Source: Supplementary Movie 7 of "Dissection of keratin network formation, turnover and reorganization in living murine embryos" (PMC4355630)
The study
The authors made a knock-in mouse in which keratin 8, an intermediate filament protein of epithelial cells, carries a yellow fluorescent protein tag (Krt8-YFP) and is made from its own gene. They use live imaging of embryos and tissues to study the keratin cytoskeleton.

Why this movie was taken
It is part of a series following keratin in free-floating, homozygous Krt8-YFP pre-implantation embryos at successive stages. This one shows a mid-blastocyst at higher spatial and temporal resolution than the earlier overview recordings. In blastocysts the tagged keratin is expressed in the trophectoderm, the outer epithelial layer. There is one panel and one marker, Krt8-YFP, shown in inverted grey: darker means more fluorescence. Lines where neighbouring cells meet are cell borders. Confocal images are shown as maximum intensity projections of planes 1 µm apart. The printed clock runs from 00:00 to 35:00 min. The stated recording interval is 210 s, but this may not match the clock and frame count exactly. Scale bar 10 µm.

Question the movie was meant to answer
How does keratin in the cytoplasm and at cell borders behave over time at this stage?

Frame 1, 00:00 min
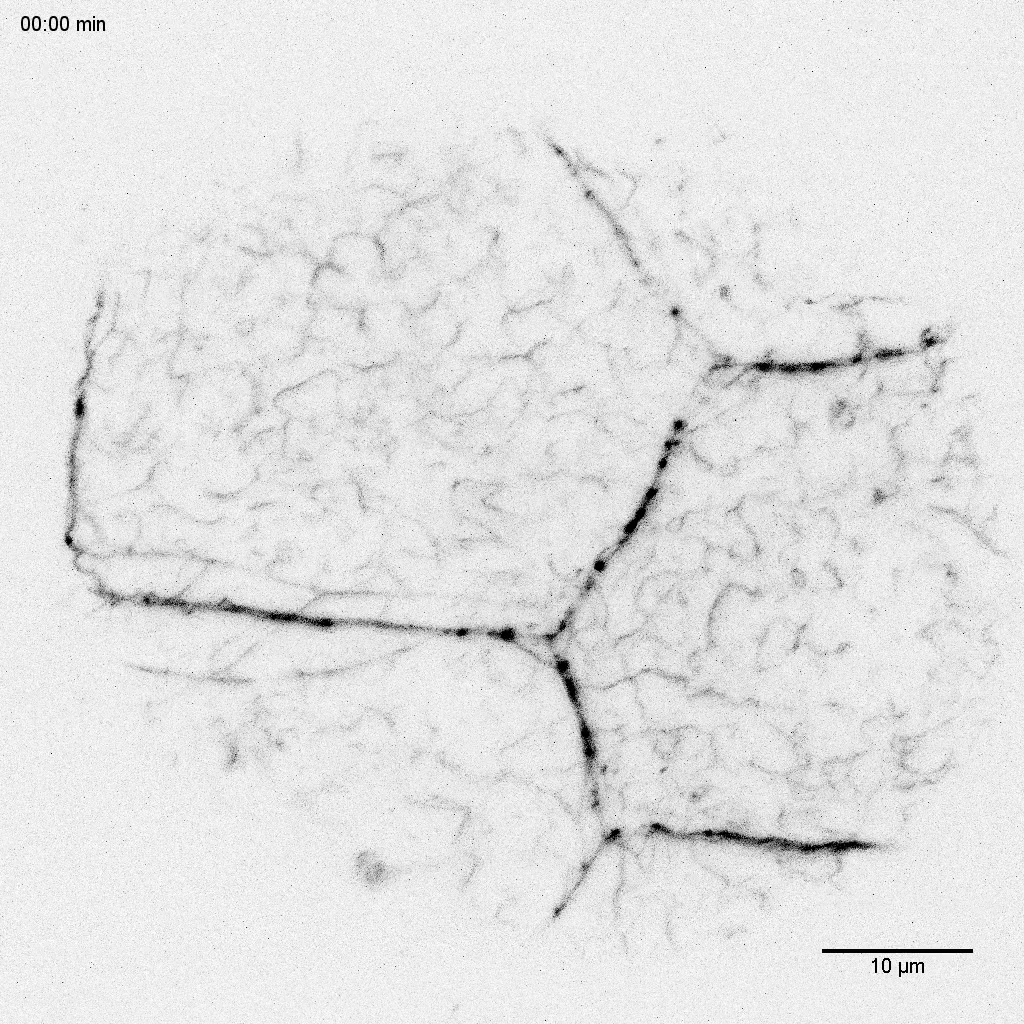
The trophectoderm is the blastocyst's outer epithelium: thin, flat cells sealed to one another that pump fluid into the cavity and withstand its pressure. Keratin 8 pairs with type I partners, keratins 18 and 19 in the early mouse embryo (PMC9751397), to build filaments that in epithelia generally anchor to desmosomes and so link neighbouring cells mechanically. Because the embryo is homozygous, all its keratin 8 carries YFP, so the signal reports the whole keratin 8 population. The movie asks how stable the border keratin is compared with the cytoplasmic filaments.

At this stage the cells have concentrated keratin at their shared borders, while each interior holds only a loose mesh of short, thin, wavy filaments. The border keratin is uneven: dense dots and short rods, joined by thinner stretches, thin out or break near some three-cell corners. The dots probably mark filaments gathered at desmosomes: this movie shows no desmosomal marker, but in other Krt8-YFP blastocysts such dots lie next to desmoglein 2 and carry desmoplakin (PMC7010626). Along the longest border, fine filaments run roughly parallel to the junction on both sides, and a few appear to join it, which suggests that border and cytoplasmic keratin are connected; the projection could also overlay filaments from different depths. One frame cannot show whether keratin is moving or exchanging between these pools.

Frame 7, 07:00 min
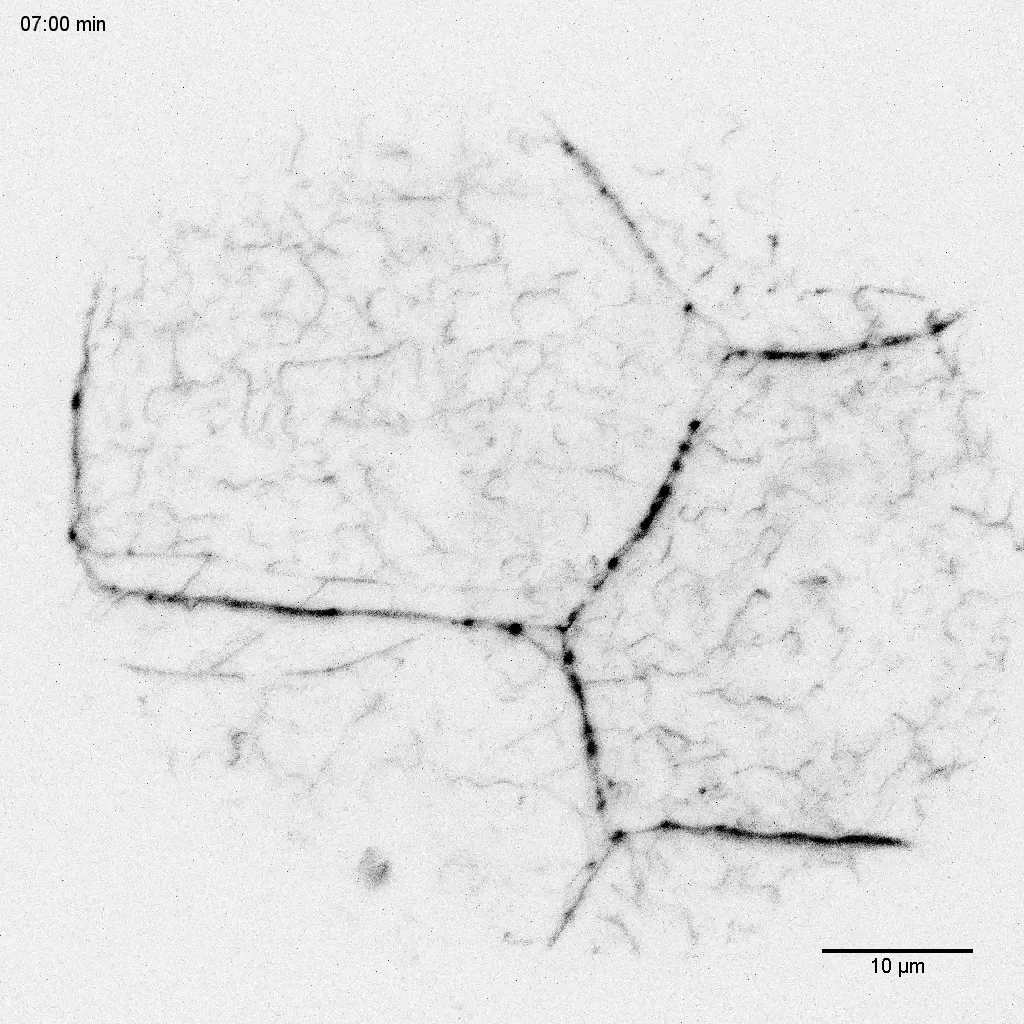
The trophectoderm keeps its border keratin in place while the cytoplasmic filaments rearrange within minutes. Along the oblique border the same dots and rods keep their order and nearly their spacing over seven minutes, which supports the earlier guess that they are anchored, probably at desmosomes. Most interior filaments bend, shift or can no longer be matched. In the right-hand cell, a strand rooted on the lower short border changes partner: at 00:00 it runs up to a wavy filament deeper in the cell, but by 03:30 and still at 07:00 it leads instead to the base of a hooked filament, which has itself changed shape and moved. This could be filaments touching and separating at their ends, although overlap in the projection could look the same. Thermal motion, cytoplasmic flow or motor transport could drive these changes, and 3.5-minute sampling cannot separate movement from assembly and disassembly. The fine filaments beside the longest border largely persist, so part of the cytoplasmic keratin is also held, perhaps by attachment to the junction.

The borders drift apart by about 1 µm, and the lower right one straightens, its gap at the three-cell corner now spanned by a thin strand. Cavity expansion could stretch the cells this way, but slight rolling of the free-floating embryo could too.

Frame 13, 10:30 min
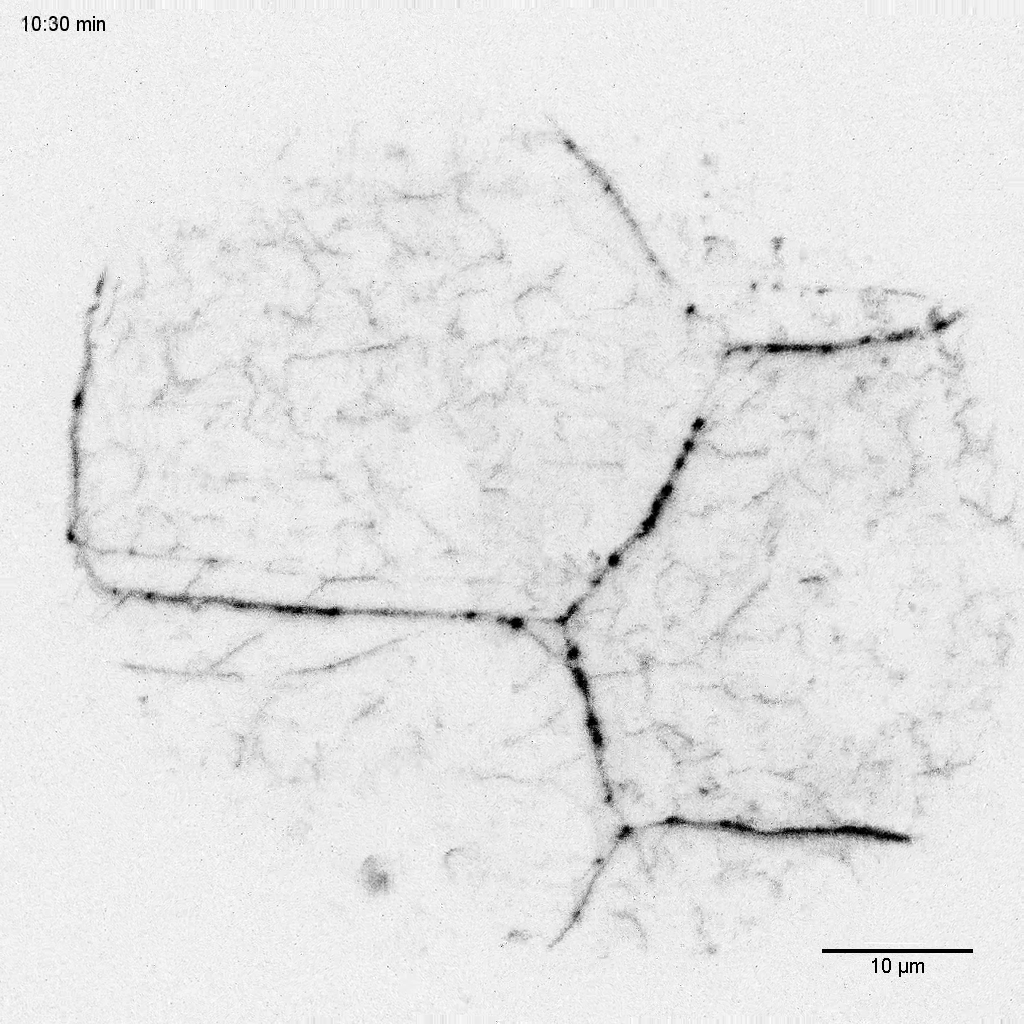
The trophectoderm's two keratin pools keep diverging in behaviour: border keratin moves only with the junctions, while free filaments change shape. The corners around the lower short border shift by about 0.5–0.6 µm, and its dots and rods travel along in the same order, as expected if filaments are fastened to the membrane.

In the right-hand cell, the hooked filament has given way to a nearly straight strand in the same place, so it has probably unbent, although part may have left the imaged depth or disassembled. Its base still meets the tip of the strand rooted on the lower short border. That rooted strand hardly changes, nor do the fine strands along the longest border, which fits tethering at a junction. A few filaments deep in the left-hand cell also persist, so the cytoplasmic mesh is more mixed in stability than my last note implied.

That mesh looks fainter overall while the borders stay dense, but the grain of the empty field fades with it, so image compression is smoothing away faint detail and no loss of cytoplasmic keratin can be inferred.

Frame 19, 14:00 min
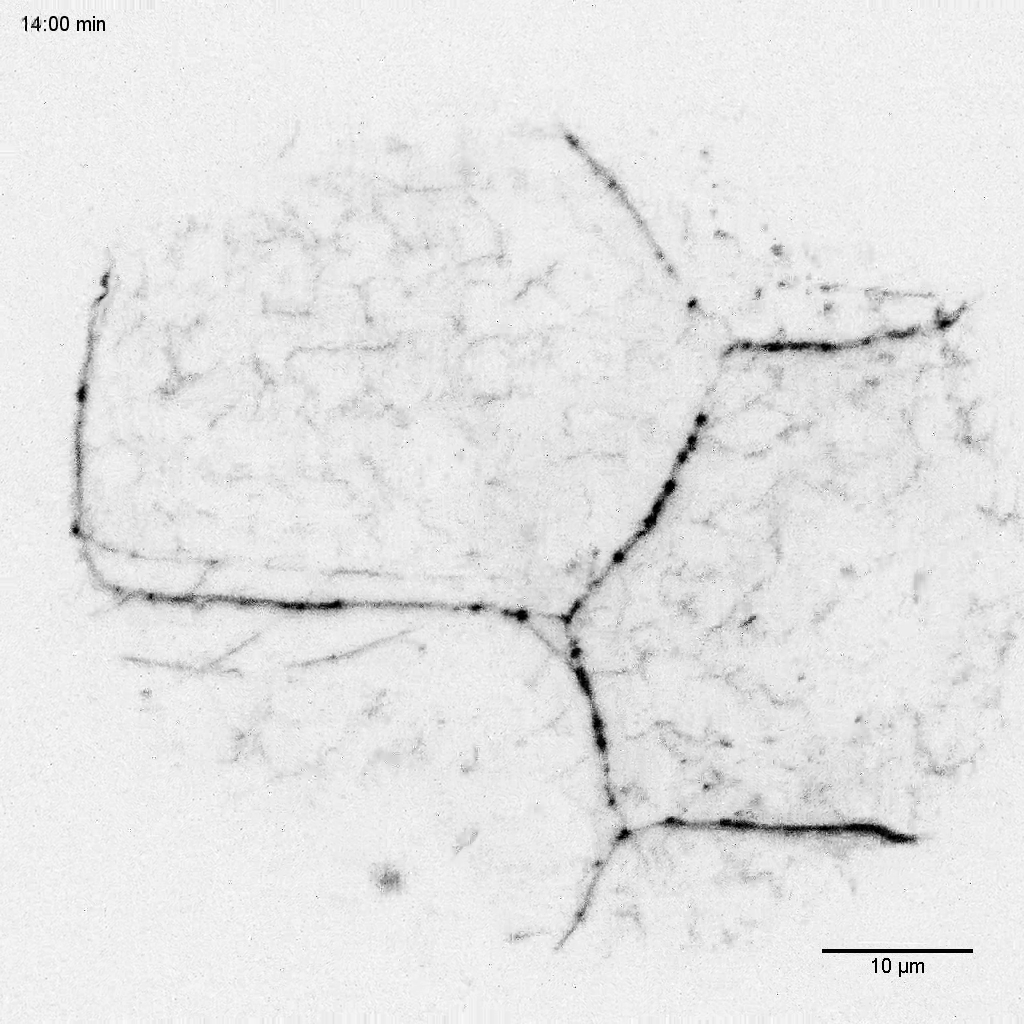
The trophectoderm keeps its junctional keratin in register while its untethered filaments continue to move or escape detection. The dots and rods on the oblique and lower short borders shift together by only about 0.3 µm and keep their order. In the right-hand cell, the strand I read as an unbent hook is much weaker, but a faint thread still lies along the same course, so it has probably persisted. A short, dense piece now sits against it and could be a filament that folded, tilted or arrived from elsewhere in the cell; a similar dense rod lay about 5 µm away at 10:30 and is no longer there. Faint detail is smoothed away in this image, so a missing filament is weak evidence of disassembly.

Filaments in contact with junctions fare better. The strand meeting the lower short border remains, as do those flanking the longest border. In the lower left cell, a thin strand cuts across the three-cell corner from a dot on the longest border to the lower short border and also persists. Such a strand could carry tension between two junctions, although the movie does not measure force.

The lower right border now bends near its far end, so the straightening noted earlier was not a lasting stretch. Local membrane movement or slight embryo rolling could explain this.

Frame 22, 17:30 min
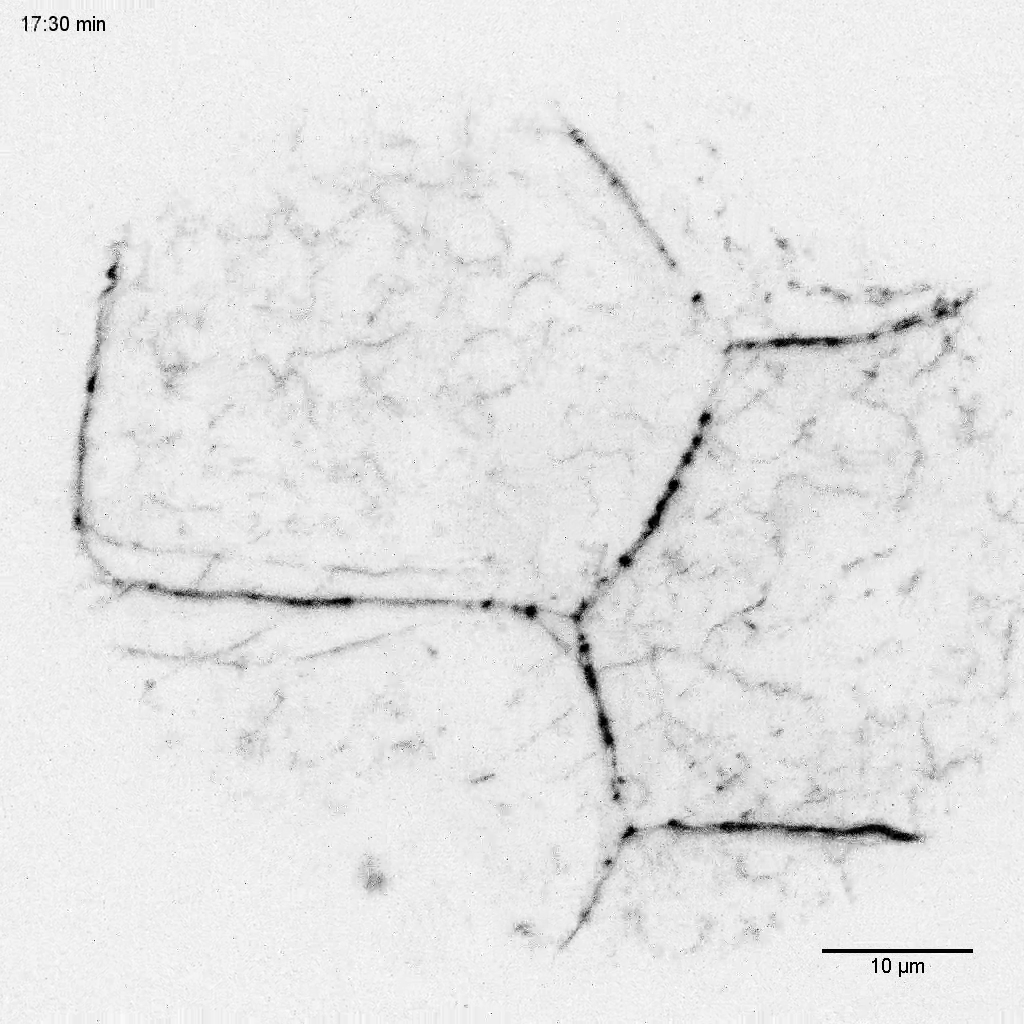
The trophectoderm's cytoplasmic keratin keeps remodelling while its junctional keratin is carried along with the cells. The dots and rods on the oblique and lower short borders keep their order as the corner between them shifts by about 0.6 µm. One addition appears: the dot at the top of the lower short border, which had only a faint shoulder on its corner side, now has a small separate companion there. It could have split off the larger dot or gathered new keratin at a nearby adhesion site. A diffuse keratin spot in the lower left cell moves about 1 µm the opposite way, so embryo drift alone cannot explain cytoplasmic motion.

In the right-hand cell, the strand rooted on the lower short border now appears longer and nearly meets a wavy filament deeper inside. A curved filament lies beside the short, dense piece, along the course of the faint thread seen at 14:00, so it is probably the same filament, now bent. Filaments may have joined, grown or moved into the imaged planes, and these frames cannot separate those routes. The corner-spanning strand and those flanking the longest border persist, again favouring tethering.

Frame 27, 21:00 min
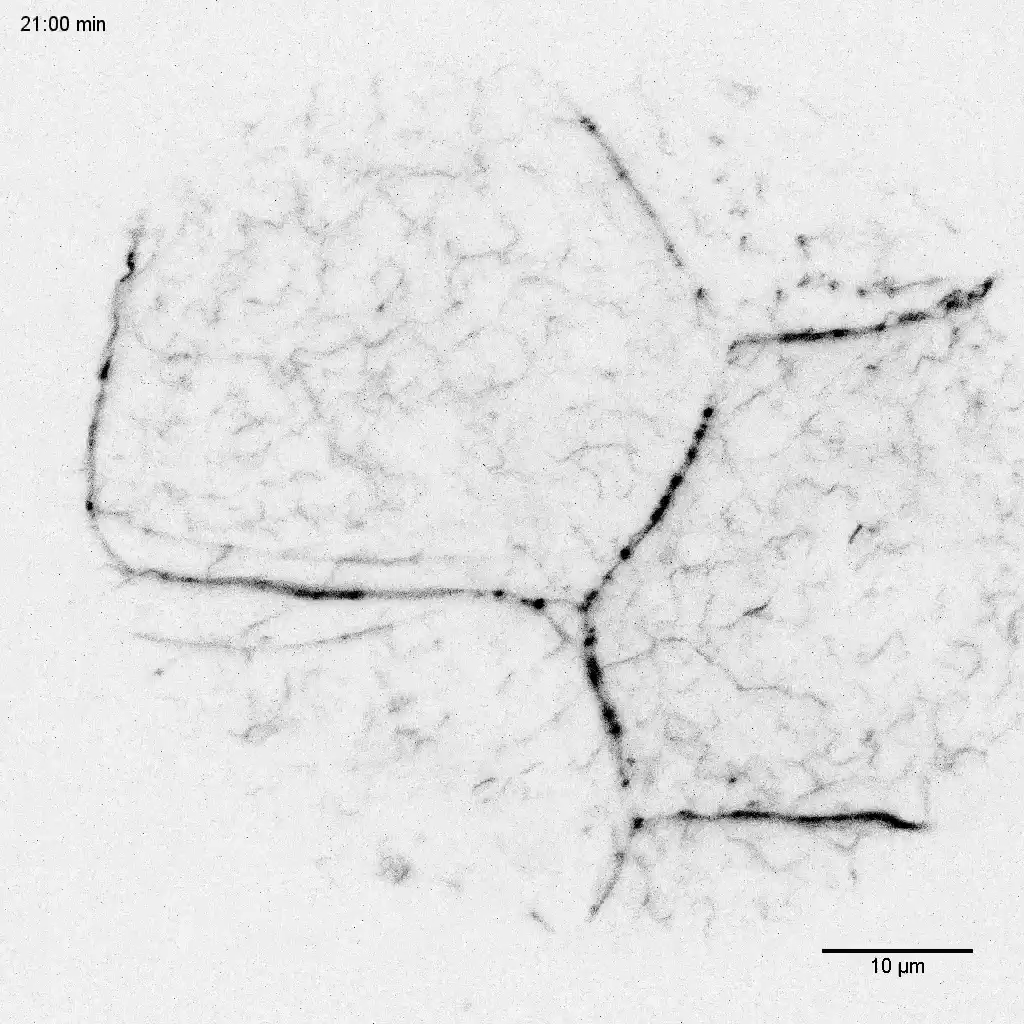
The trophectoderm again has a keratin filament that appears to run unbroken from a junction deep into the cytoplasm. In the right-hand cell, the strand rooted on the lower short border and the wavy filament beyond it form one arching thread about 16 µm long. The same strand approached this filament at 00:00 and led to the hooked one from 03:30 to 10:30, so such contacts are probably made and lost repeatedly. In other Krt8-YFP blastocysts, keratin particles elongate and fuse into longer filaments (PMC7010626), so joining is plausible, but the missing link may simply have moved into the imaged depth.

A second junction appears beside the longest border. The lower flanking strand had two parts separated by a gap of nearly 3 µm, and they now form one continuous strand, again by fusion or by a segment entering the imaged planes. The corner-spanning and upper flanking strands persist.

Free filaments still remodel. The curved filament and the short, dense piece have given way to one dense rod with a thin tail, perhaps by merging; another dense rod appears farther out, and most of the left-hand cell's mesh is rearranged.

Junctional keratin keeps its dot order while the borders shift unevenly, the leftmost by over 1 µm and the oblique one by roughly 0.5 µm or less. Slight embryo rolling could explain this, as could cell-shape change. The diffuse spot in the lower left cell reverses direction, arguing against sustained directed transport.

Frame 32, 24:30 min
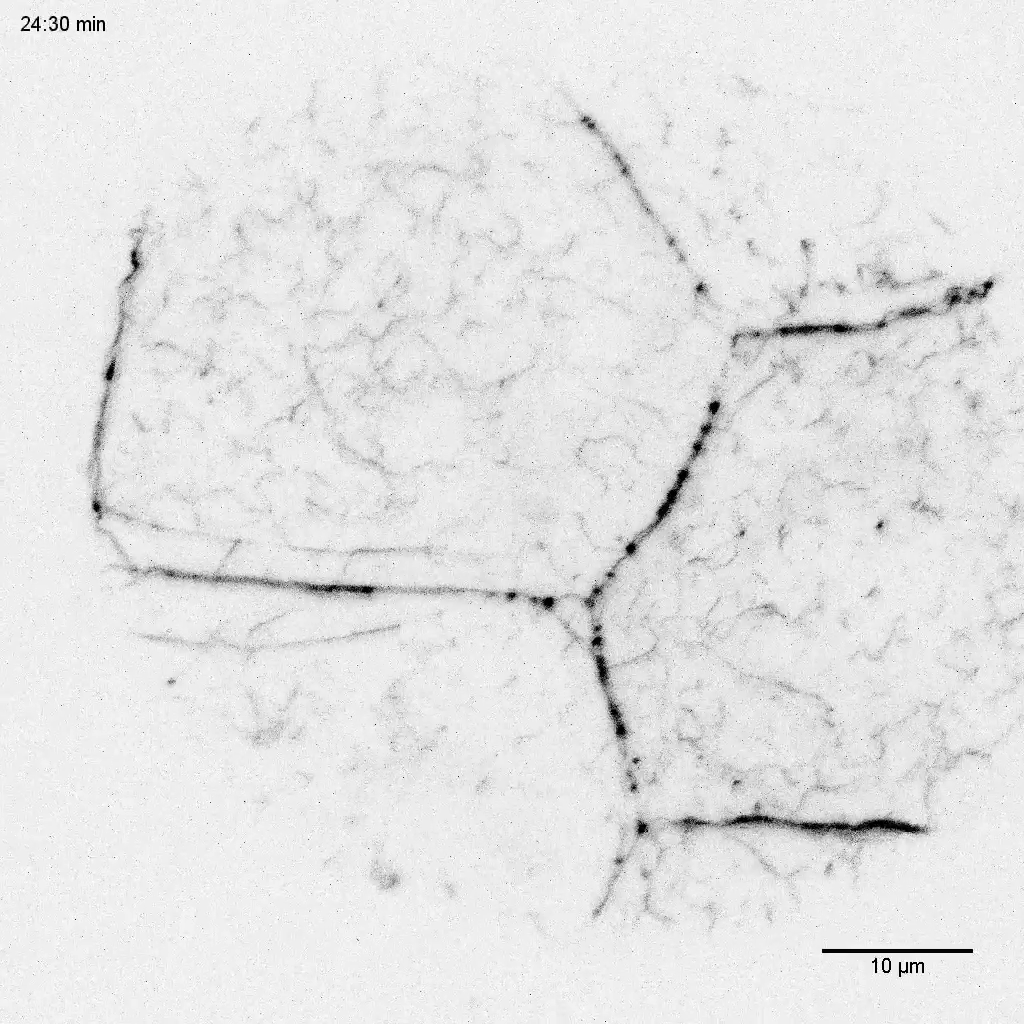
The trophectoderm keeps its rooted keratin attached to the junction while the free end remodels. In the right-hand cell, the long thread no longer looks continuous: the strand on the lower short border keeps its base but hooks back at its tip, and the deeper filament lies separate and straighter. It may have severed or slid out of depth, but the link at 21:00 may only have been overlap in projection, so my inference of a physical connection between the pools is weakened.

The two dense rods change differently. The inner one is now a curved filament, thickened in the middle, in nearly the same place. The outer one is gone and a compact dot lies about 1.5 µm away, possibly the same filament seen end-on or folded.

Border dots keep their order as most junctions shift about 0.4–0.8 µm the same way, suggesting embryo drift or rolling. On the longest border, however, the two dots nearest the central corner lie closer together, about 2.3 µm apart compared with 2.6 µm at 21:00, so they may slide as well as drift. The corner-spanning strand and the upper flanking strand travel along, as expected if tethered. The lower flanking strand stays continuous but shifts only about half as far as that border, so its attachment there is less certain.

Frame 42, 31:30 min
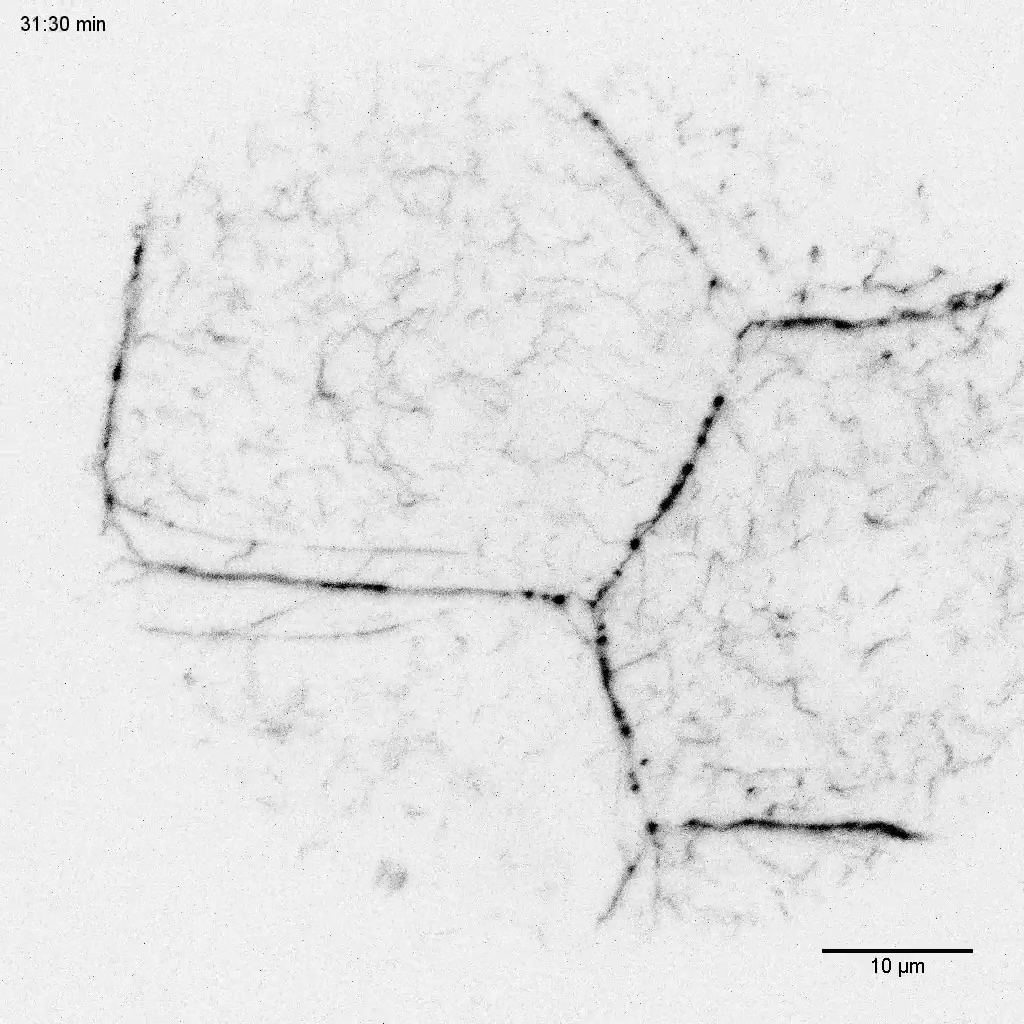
The trophectoderm keeps its junctional keratin in order, but that keratin is not rigidly fixed. Between 24:30 and 31:30 the dots and rod on the longest border move about 0.8–1.0 µm toward the central three-cell corner, while the corner itself and the lower short border move only about 0.3 µm. The two dots nearest the corner are therefore closer, now about 2 µm apart. Whole-embryo drift cannot compress a row of dots, so the anchored sites may slide or the membrane between them may shorten. On the oblique border, one of two fine strands joining the lowest large dot to the rod above it bows out into the left-hand cell as a small loop fixed at both ends, as if a cable had slackened.

In the right-hand cell, the compact dot has become a small curved filament, then a short dense piece in nearly the same place, which supports my guess that it was a folded or end-on filament rather than a disassembly remnant. The deep filament that once seemed to join the rooted strand is now only a kinked fragment, while the rooted strand still holds its base on the lower short border.

The lower flanking strand persists, but its end stays put while the longest border's keratin moves past it by nearly 1 µm, so it is not carried as one unit with that border.

The far end of the lower right border bends and falls back about 1 µm relative to its near corner, perhaps from local deformation or curving out of the imaged depth.

